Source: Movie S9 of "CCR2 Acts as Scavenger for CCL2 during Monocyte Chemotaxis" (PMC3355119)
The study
The authors film freshly isolated, untransfected human blood monocytes exposed to a gradient of the chemokine CCL2, and ask what happens to the chemokine and its receptor CCR2 while cells respond. CCL2 fused to the red fluorescent protein mCherry serves as an indirect read-out of the receptor.

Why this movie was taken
It is the PI 3-kinase inhibition test. Monocytes were pretreated with 100 nM wortmannin, a PI 3-kinase inhibitor (30 min in the caption, 20 min in the text). They lie on glass coated with poly-D-lysine and a thin Matrigel layer, at 37°C. A micropipette releases 100 nM CCL2-mCherry at constant pressure; it may be moved during recording. Single panel: grey is the transmitted-light (DIC) image, red is CCL2-mCherry fluorescence, overlaid. Confocal microscope, routinely a 63× objective. The printed clock (mm:ss) runs from 00:00 to 17:44 over 267 frames, about 4 s per frame. No scale bar.

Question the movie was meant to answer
With PI 3-kinase inhibited, how do monocytes behave in shape and movement relative to the pipette, and does red chemokine signal appear in them, and where?

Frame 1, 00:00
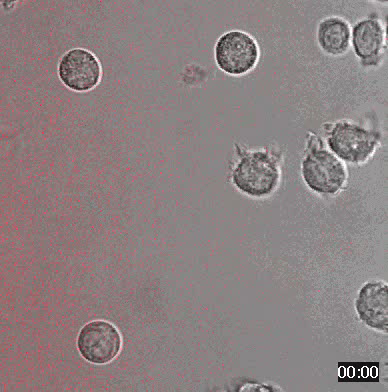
These human monocytes normally detect CCL2 through CCR2, a Gi-coupled receptor. In leukocytes generally, Gβγ released by such receptors activates PI 3-kinase γ, and the resulting PIP3 helps Rac-driven actin build a front toward the source. Ligand-bound CCR2 can also be internalised, so CCL2-mCherry that concentrates on or in a cell would report indirectly where the receptor has carried it. Wortmannin blocks PIP3 production and, at 100 nM, probably also Vps34, which serves endosome traffic. The test therefore asks whether polarity, migration and chemokine uptake can proceed without these lipids.

Chemokine is already reaching the cells: the diffuse CCL2-mCherry signal is strongest along one edge and fades across the field, placing the pipette, not itself visible, probably beyond that edge. The two cells nearest this edge, and one farther away, are round and smooth, without a front. Several cells farther down the gradient carry ruffles or finger-like projections, so inhibition has not abolished actin-based protrusion. The clearest projections point roughly across the gradient rather than up it, but one frame cannot show whether they are steered. No cell holds chemokine signal clearly above the surrounding speckle, so uptake, if it occurs, has yet to become detectable.

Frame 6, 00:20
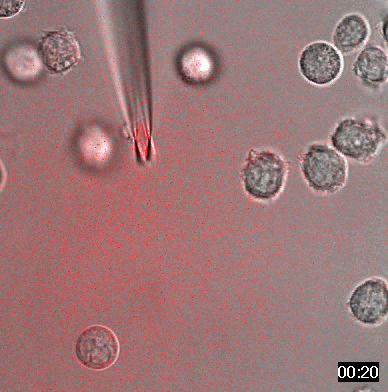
The chemokine source has moved among the cells: by 00:12 the pipette tip lies near the loose trio of ruffled monocytes, and CCL2-mCherry haze now spreads from it, so any directional response must be judged from here.

The fastest movements are not migration. Two smooth, round cells travel one to several cell diameters within seconds, far faster than monocytes crawl; one passes the pipette and rises out of focus, while others are swept in. These cells are probably unattached and carried by fluid flow, so their roundness, noted earlier, cannot be credited to wortmannin.

The trio largely holds its place, consistent with adhesion. Its two members nearest the tip lose their long projections, leaving short tufts. Retraction begins before the pipette appears, so it probably reflects ordinary turnover of actin protrusions, though the earlier chemokine or slight refocusing could contribute. No cell has extended a front toward the tip. The tint over some cells matches the surrounding haze, so there is no clear sign of uptake yet.

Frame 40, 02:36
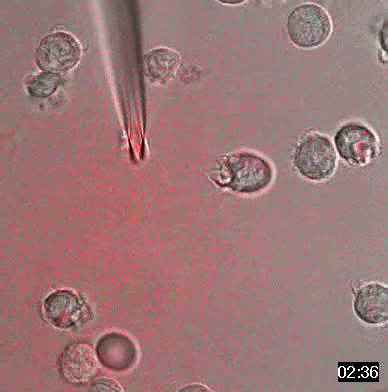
The nearest monocyte of the trio now polarises toward the CCL2 source despite wortmannin. From about 01:52 its scattered tufts give way to one projection facing the tip. By 02:36 it has a ruffled front, an elongated body and a smooth rear that has advanced about a third of a cell diameter. This slow, shape-led advance looks like the start of crawling rather than drift. If PI 3-kinase is effectively blocked, another route from CCR2 to Rac and actin probably suffices.

Steering is not uniform. The middle cell extends a point mostly across the gradient, then rounds up again; the third ruffles on a side facing away from the source.

CCL2-mCherry now gathers inside cells, as faint patches in the polarised cell and a distinct spot beside the third cell's ruffles. A monocyte that drifted in below, and then put out a lobe, also holds a spot near it. This suggests uptake of receptor-bound chemokine, though overlay alone cannot exclude surface clusters.

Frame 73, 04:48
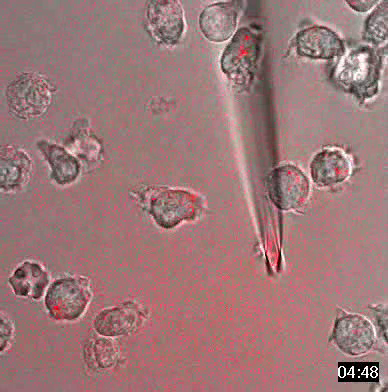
Several monocytes are now crawling up the CCL2 gradient despite wortmannin, so the first cell's polarisation was not an isolated event. Judged against debris fixed to the glass, since the view was re-framed, the polarised cell advances about one body length with its ruffles leading. A cell on the opposite side of the tip and the lobed cell below it also converge on it. The trio's middle and third cells stay put, so the response remains uneven. PI 3-kinase-independent signalling to actin probably drives this steering, although the degree of inhibition is not shown.

CCL2-mCherry collects in bright patches from about 02:56, mainly in the rear half of the moving cells, opposite the ruffles. The patches persist as the surrounding haze weakens, which favours retained, probably endocytosed chemokine carried with CCR2.

By 04:48 the source has moved behind the polarised cell. Its main ruffles still face the old position, so it has not clearly turned.

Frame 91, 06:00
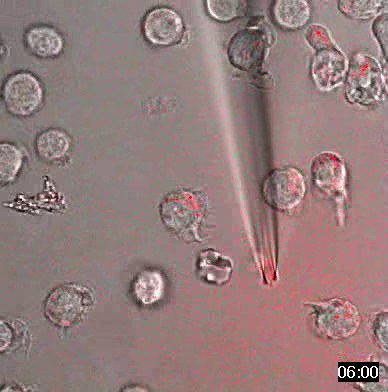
The polarised monocyte now reverses its polarity toward the relocated CCL2 source, so steering persists despite wortmannin. Its old ruffles withdraw, the cell rounds up by about 05:24, and by 06:00 new ruffles rise on the side facing the tip. It has barely advanced, so it has built a new front rather than crawled in an arc. Receptor-driven actin assembly probably collapsed on one side and restarted on the other.

Other cells support this. One beside the pipette shaft rounds, then extends a long process in the tip's general direction, while one beyond the tip shifts toward it behind a pointed projection. Two cells farther up the shaft hold CCL2-mCherry in the half away from the tip, one in a bulb-like rear. In the reversed cell the signal still lies near the new front, so chemokine-laden compartments probably reposition after actin does.

The small crenated cell and several neighbours drift through passively.

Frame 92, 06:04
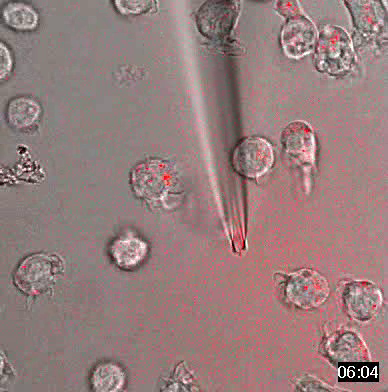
The monocytes keep the polarity they had, as expected over four seconds: cells, fixed debris and pipette shift together, so the view was re-framed and the displacement is not migration. Ruffling is quick enough to register. The reversed cell's front opens into a broader, rounded lobe on the side facing the tip, so actin there is still being remodelled despite wortmannin. Its CCL2-mCherry patch remains near that side and has not yet moved rearward.

Newly visible cells beyond the tip add to the case for steering. One carries ruffles on the side roughly facing the source, with chemokine signal along its opposite edge, matching the rear-half pattern seen in the earlier moving cells, though its history is unknown.

The crenated cell has left its place, leaving only a blurred shadow nearby, and its bright round neighbour slips slightly relative to the debris; both are probably unattached and carried by flow.

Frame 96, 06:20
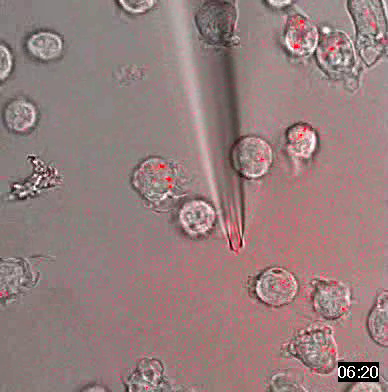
The monocytes are rapidly remodelling both ends, so actin turnover stays active despite wortmannin. In the group higher along the shaft, one cell draws its bulb-like rear into its body, and the CCL2-mCherry held there comes in with it. That looks like rear contraction, probably myosin-driven, and favours retained chemokine cargo. Two neighbours push lobes roughly down the shaft, toward the tip only in a general way, with chemokine still mostly behind.

Protrusions near the source are not permanent. The reversed cell's rounded lobe shrinks among thin ruffles by 06:12, then opens again low on the tip-facing side by 06:20, while its chemokine patch separates into several spots but stays on that side. The cell beyond the tip withdraws the pointed projection it had aimed at the source, keeping only a short tuft. The cell beside the shaft shortens, and its long process shrinks or leaves focus.

Cells beyond the tip shift together in one step, probably from stage movement during the scan. The bright round cell covers about two diameters and stops near the reversed cell, too fast for crawling and probably carried by flow.

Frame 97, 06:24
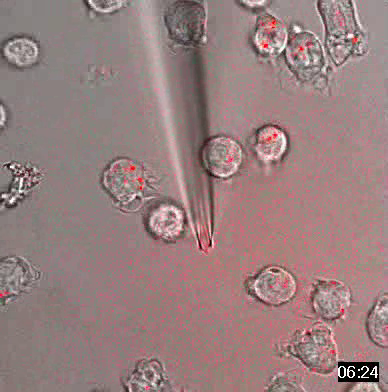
The monocytes keep their overall polarity over these four seconds, while their actin edges go on remodelling despite wortmannin. In the reversed cell, the rounded lobe low on its tip-facing side persists, marginally fuller, beside fine ruffles. The cell beyond the tip that lately withdrew its pointed projection shows a small blunt one roughly facing the source. Both changes are slight and local, with no measurable crawling. The cell beside the shaft rounds up further, leaving only a faint process.

CCL2-mCherry stays put while the edges change. The reversed cell's spots remain on its tip-facing side, and the rounding cell's lie mostly away from the tip. That fits cargo held inside the cells and moving more slowly than actin, though surface clusters remain possible.

The tip and upper cells now make the same shift the lower cells made at 06:20. This supports mid-scan stage movement, so the wider gap to the cells beyond the tip is not retreat.

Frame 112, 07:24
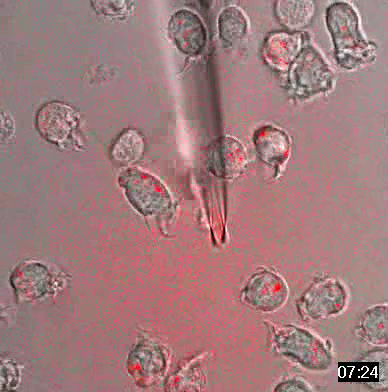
The monocytes are now converging on the CCL2 source from several sides, so gradient sensing and crawling both persist under wortmannin. The reversed cell turns its new polarity into movement: it elongates, its front reaches toward the tip, and it advances roughly two-thirds of a cell diameter relative to fixed debris. The cell farther out on that side also advances behind ruffles. The cell beside the shaft re-extends its process, so the earlier rounding was a pause.

Not every ruffled cell counts as steered. A monocyte that settles into focus by 07:04 carries ruffles roughly facing the tip, but it slides steadily by about one diameter in 24 seconds, in the same direction as a small round cell that glides several diameters in a minute. Both are probably carried by flow.

In the reversed cell, CCL2-mCherry spots now lie mid-body, behind the front; the front has probably grown past them while the cell carried them along. Cells approaching from below also hold chemokine opposite their protrusions. The cell beyond the tip, smooth after withdrawing its earlier projection, gathers one bright spot from about 06:36, on the side away from the tip, while barely moving, so accumulation does not require simultaneous advance.

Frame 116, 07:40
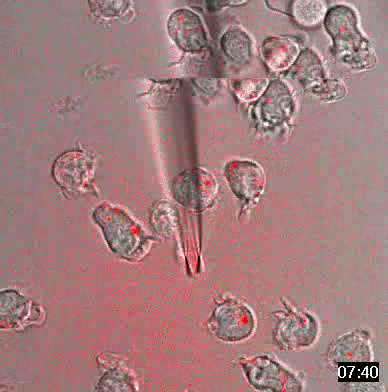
The attached monocytes keep rebuilding their fronts toward the source under wortmannin, now more by reshaping than by travelling. The reversed cell's thin leading processes give way to a broad lobe on its tip-facing side, and its rear narrows to a blunt knob. Probably actin spreads at the front while myosin squeezes the rear. A cell higher along the shaft likewise pinches a waist behind its ruffled front.

The cell beyond the tip that brightened while smooth again raises small tufts roughly facing the source, its brightest CCL2-mCherry spot on the opposite side. It had already aimed a projection at the source around 06:00, with only faint spots inside, so its uptake cannot be said to have preceded polarity; accumulation and protrusion simply follow different time courses. In the reversed cell the brightest spot lies near the front half, so rear placement is not universal.

A ruffled round cell farther out glides about one diameter in 12 seconds alongside the small round cell. Both are probably carried by flow, so ruffles alone do not prove adhesion. The repeated cells reflect stage movement mid-scan.

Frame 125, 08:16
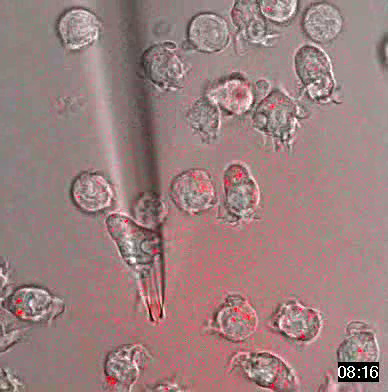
The monocytes are still crawling toward the CCL2 source under wortmannin, and shape changes now come with real advance relative to the fixed debris. The cell approaching from the far side moves about half a body length behind a lobe facing the tip, while the pear-shaped cell beside the shaft gathers its trailing end into a knob behind a ruffled front. Both hold CCL2-mCherry in the rear, as does the cell coming from below. Rear contraction probably packs endocytosed chemokine there as the front moves on.

The reversed cell broadens its front by 08:00 and creeps forward. The pipette then advances and sweeps against it, so its final wedge shape may be partly mechanical.

Rear placement stays dynamic: in the tufted cell beyond the tip, one bright spot gives way to several scattered ones. The round cell uncovered by the shaft holds chemokine without moving, again separating uptake from migration.

Higher up, a small cell loses its tail and travels about one diameter in half a minute, perhaps helped by flow.

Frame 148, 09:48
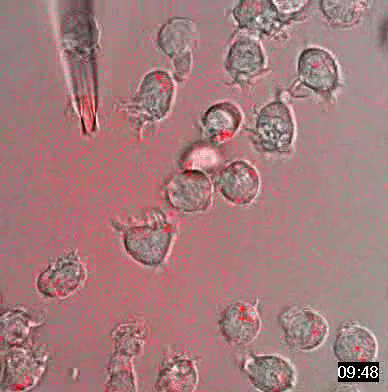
The monocytes re-aim their fronts after the CCL2 source jumps to their other side by 08:32, so wortmannin has not stopped repeated steering. Freed from the pipette, the twice-challenged cell still ruffles toward the old tip position until 08:48. By 09:04 that end is smooth and new processes rise on the opposite side, facing the source, and it then advances about a third of a diameter. The cell on its far side first rounds, then ruffles toward the new tip, and the one from below rounds, then stretches upward. The cell beside the shaft swings its ruffles from pointing along the shaft to facing the tip.

CCL2-mCherry again follows more slowly than actin: spots lying in the former rear of the reversing cell now sit at the base of its new front, whereas the cell beside the shaft concentrates signal in its rear.

Not all respond: the pear-shaped cell rounds up and the tufted cell stays put. A small cell works along its neighbours, trailing a strand that is gone by 09:36, probably a retraction fibre. At 09:40 it abruptly turns bright and out of focus against the same neighbour, so it has apparently lifted off the glass, faster than crawling would allow.

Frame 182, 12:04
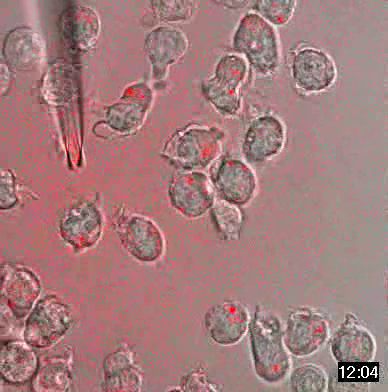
The monocytes are now closing on the CCL2 source from several sides, so wortmannin has blocked neither steering nor sustained crawling. The cell beyond the twice-challenged one advances about a full diameter toward the tip, while the latter mostly stays put, ruffling toward it and trailing a thin tail from about 10:32 that is gone by 12:04. A bright chemokine spot stays at the base of its front until about 10:56. A smooth, chemokine-bearing cell elongates, rounds up, then spreads a broad ruffled front toward the source after 11:20.

The cell beside the shaft creeps forward and pinches a deep waist, leaving bright CCL2-mCherry in its rear bulb. The newly spread cell and a distant elongating one also hold signal opposite their fronts. Myosin contraction probably shapes these rears; anterior actin growth may leave endocytosed cargo behind.

Two adjoining cells carry chemokine spots yet barely travel, again separating uptake from migration. The small cell that had lifted off stays out of focus as it passes them, apparently over or between them, and settles beyond, away from the source; whether it crawled or slid is unclear.

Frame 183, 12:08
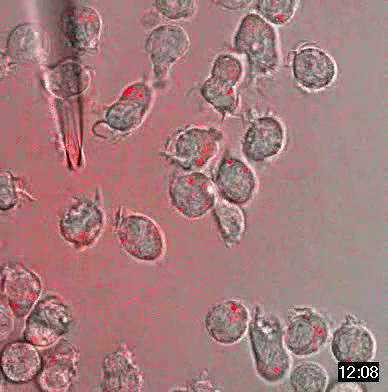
The monocytes keep their fronts, rears and positions over these four seconds while the source stays still, so there is no measurable crawling, only turnover at the actin-rich edges under wortmannin. In the oval cell below the tip, a loose tuft gathers into one thin upright fold on the side facing the source. The recently spread cell's broad front now looks like separate narrow folds, and the waisted cell beside the shaft has a shallower constriction, probably because its contractile ring of cortex has eased.

These shape changes need caution: several cells, including one over the shaft, sharpen together, suggesting a small focus shift. That could also explain why CCL2-mCherry patches dim or break into smaller spots in several cells. The chemokine nevertheless stays in the same half of each, opposite the fronts of the waisted and spread cells.

The small cell that passed between its neighbours now tapers to a point directed away from the source, so not every cell is oriented by CCL2.

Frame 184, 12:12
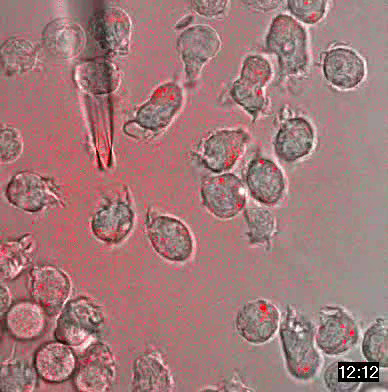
The monocytes keep their polarity over these four seconds. Cells and pipette shift together because the view was re-framed, so there is no measurable crawling, and what changes is the actin-rich edges under wortmannin. Beside the shaft, the waisted cell's thin frontal fold opens into a wider hook reaching toward the source, probably a membrane sheet being lifted by actin, while its CCL2-mCherry patch stays packed in the rear half.

The small cell that passed between its neighbours swaps its taper for a blunt edge with several short spikes, still pointing away from the source. Its taper was therefore brief, and is weaker evidence of sustained orientation than I suggested, though focus may contribute.

The re-framing brings in more of the far side of the tip: one cell holds ruffles roughly facing the source, another points projections loosely that way, consistent with steering from several sides. A blurred round cell beside the shaft slips by roughly an eighth of a diameter, continuing a drift already under way, so it is probably loose.

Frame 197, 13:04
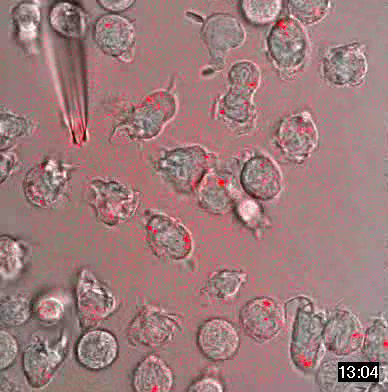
The monocytes keep crawling toward the CCL2 source under wortmannin. The recently spread cell first compacts, then elongates behind a ruffled front and covers about one diameter toward the source in 52 seconds, its trailing edge still touching one chemokine-bearing neighbour. That neighbour, the one adjoining it and the oval cell hardly move. The cell just below the tip broadens its ruffles and advances nearly half a diameter. Farther down, a compact cell grows into a wedge pointing toward the source, with CCL2-mCherry in its blunt rear half.

Beside the shaft, the waisted cell loses its constriction, opens its hook into several processes and trails a thin rear tail from about 12:48, probably membrane still stuck to the substrate. The oval cell carries spots at both ends, so rear placement is again not universal.

The small passing cell rounds up and turns refractile, probably lifting off the glass. A ruffled small cell and a round one travel two to three diameters away from the source, probably carried by flow. The pipette withdraws slightly only after 12:56, too late to judge any response.

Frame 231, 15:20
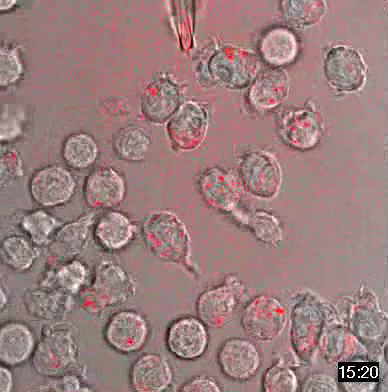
The monocytes re-aim again after the CCL2 source jumps to their far side by 13:28, so repeated steering persists under wortmannin. The recently spread cell swings its front from the old tip position to the new one, crawls more than half a diameter with CCL2-mCherry packed in a rear bulb until about 14:56, then shortens with the signal still at its rear. The cell once beside the shaft turns more slowly, raising ruffles toward the tip by 14:36. Another, now beside the tip, advances a little more than one diameter.

The wedge-shaped cell redirects its protrusions while chemokine stays in its opposite end. Two cells near the former source point lobes toward the new tip by 14:28, then round up by 15:12, perhaps because guidance is weaker there. Distance is not the whole cause: a two-lobed cell only about a diameter from the new tip also rounds up by 14:04 and builds no clear front. The oval cell barely moves but draws out a tail.

Haze rises around 14:56, then fades while spots persist, favouring retained cargo. A ruffled lower cell travels alongside a smooth drifting one, so flow may help it. The small refractile cell flattens again after 14:12, so my suggestion that it was lifting off did not lead to release.

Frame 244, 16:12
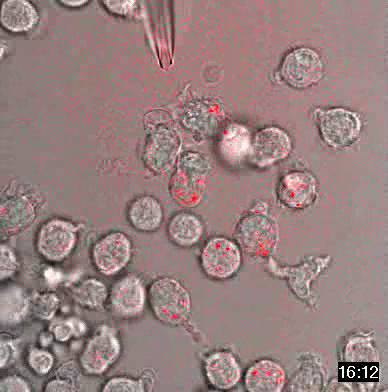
The monocytes follow the CCL2 source as it withdraws in steps by about one cell diameter before 15:56, so steering continues under wortmannin. Judged against fixed debris, the cell that was beside the tip crawls roughly three-quarters of a diameter after it behind a fringe of ruffles, with CCL2-mCherry left on its trailing side. Of the two adjoining cells, one raises a rounded lobe toward the tip. The other lengthens and pinches a waist, its chemokine packed in the rear bulb, probably by myosin contraction.

Farther away, the larger of a pair raises a small tuft toward the source with signal at its opposite end, while its partner rounds up and keeps its spots. The small cell beside them spreads into pointed branches and moves away from the source, trailing a strand, so it is motile but not visibly guided.

A smooth round cell turns bright and slides over a diameter, probably loose above the glass. In the crowded group farther off, one ruffled cell gives way to clustered round bodies, possibly blebbing.

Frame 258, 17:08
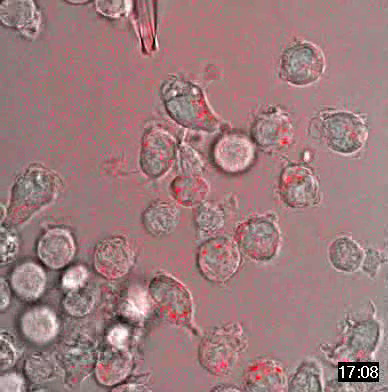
The monocytes keep tracking CCL2 under wortmannin, now with several fresh fronts. By 16:40 the nearest cell has drawn out its ruffled fringe into a wedge aimed at the tip, CCL2-mCherry in its tapered rear, before the source withdraws slightly after 16:48. The waisted cell stretches its front into a thin strip while its chemokine-laden bulb stays behind, probably still attached. Its neighbour, in contrast, withdraws its lobe by 16:32.

Two cells off to the side raise ruffles facing the tip and acquire spots on their opposite sides, as does a cell far below. Haze also rises from 16:40, so uptake is plausible, though settling into focus may reveal older spots. The larger cell of the pair instead loses its rear spot, so placement stays dynamic.

The branched small cell crawls on away from the source, its rear rounding. The crowd's clustered bodies shift and disappear, so loose particles now seem as likely as blebbing.

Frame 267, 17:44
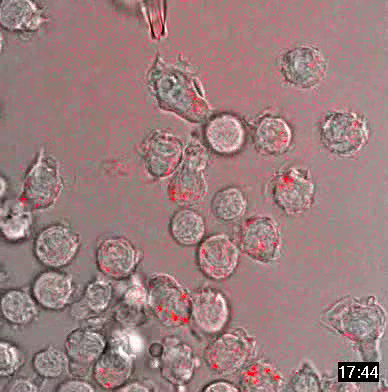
The monocytes end the recording still crawling toward CCL2, so steering persists under wortmannin. By 17:28 the nearest cell has broken its wedge into pointed processes, then advances nearly half a diameter relative to fixed debris with CCL2-mCherry in its rear. The smooth round cell touching that rear follows at a similar pace, perhaps towed by an adhesion. The waisted cell's body fills forward into its thin strip, its signal still at the base. The cell at the far side keeps its tail until 17:36, then draws it in behind a spike roughly facing the tip. Another low in the field spreads a broad front.

Fronts remain transient: several side cells round up, and one holds its brightest signal nearer the source. The pipette moves only after 17:28, too late to explain most of this.

Two small cells round up and glide, probably loosely attached, and the branched cell leaves the field. In the crowd, a knobbly cell drifts through, so some clustered bodies probably were blebs on a loose cell after all.

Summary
Monocytes sense CCL2 through CCR2, which is known to signal through Gi to actin and can carry bound ligand inside. Here, after wortmannin, attached cells still build ruffled fronts toward the source, crawl and re-aim. The first clear cell polarises from 01:52 and advances about a body length by 04:48. When the source moves behind it, it withdraws its front, rounds up and raises a new one by 06:00. Further relocations by 08:32 and 13:28 bring new rounds of turning, and cells follow the withdrawing source from 15:56 to 17:44. Fronts are transient, and many cells stay put or round up, some of them close to the tip.

CCL2-mCherry gathers as patches from about 02:36, often in the half opposite the front, and persists as the haze fades. This favours endocytosed cargo. Probably a PI 3-kinase-independent route drives actin at the front, while myosin shapes the waists and bulb-like rears. Fast-gliding cells, some of them ruffled, are probably loose and carried by flow.

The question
Treated monocytes ruffle, elongate, crawl toward the pipette and reorient when it moves (02:36–04:48, 06:00–07:24, 08:32–09:48, 13:28–15:20, 17:28–17:44). Chemokine signal appears in many of them as discrete patches, commonly opposite the front (08:16, 12:12, 17:44), but sometimes near it (06:04), scattered or at both ends.

The movie answers clearly that these behaviours and chemokine accumulation occur after treatment. The study's movie with a relocated source and no inhibitor shows similar ruffled fronts and rear patches, so no gross defect is apparent, although cell number and imaging differ too much to compare speed, accuracy or uptake. Neutrophils can also polarise and migrate without PI 3-kinase activity (PMC2518103). Independence is answered only partly, because inhibition is not verified. The overlay cannot fully separate internal from surface signal, and the signal reports CCR2 only indirectly; in the companion movie with a CCR2 antagonist the cells gain no visible patches, which supports that link.

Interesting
1. Actin reverses before cargo does. After source jumps, chemokine spots lie near the new front (06:00, 09:48), in one cell until about 10:56, and only sometimes end up farther back (07:24). Rear placement may therefore follow polarity, not set it. Moderately sure. Test: film actin, microtubules and CCL2-mCherry together during switches, with and without nocodazole.

2. Accumulation can occur without migration. One cell gathered a bright spot from about 06:36 to 07:24 while smooth and barely moving, although it had aimed a projection at the source around 06:00, and two adjoining cells held spots while barely moving (12:04). In the companion pertussis-toxin movie, cells that stay in place also gain spots. Uptake may need less signalling than crawling. Fairly sure of the observation, less of the cause. Test: block actin or adhesion and measure uptake, using a surface quench or acid wash.

3. One small cell crawled away from the source (15:20–17:08) without obvious chemokine signal. It is probably the same cell that lifted out of focus at 09:40 and passed between two neighbours. It may be a CCR2-low monocyte or a contaminating lymphocyte. Speculative, from one cell. Test: stain for CD14, CD16, CCR2 and CD3 after filming.

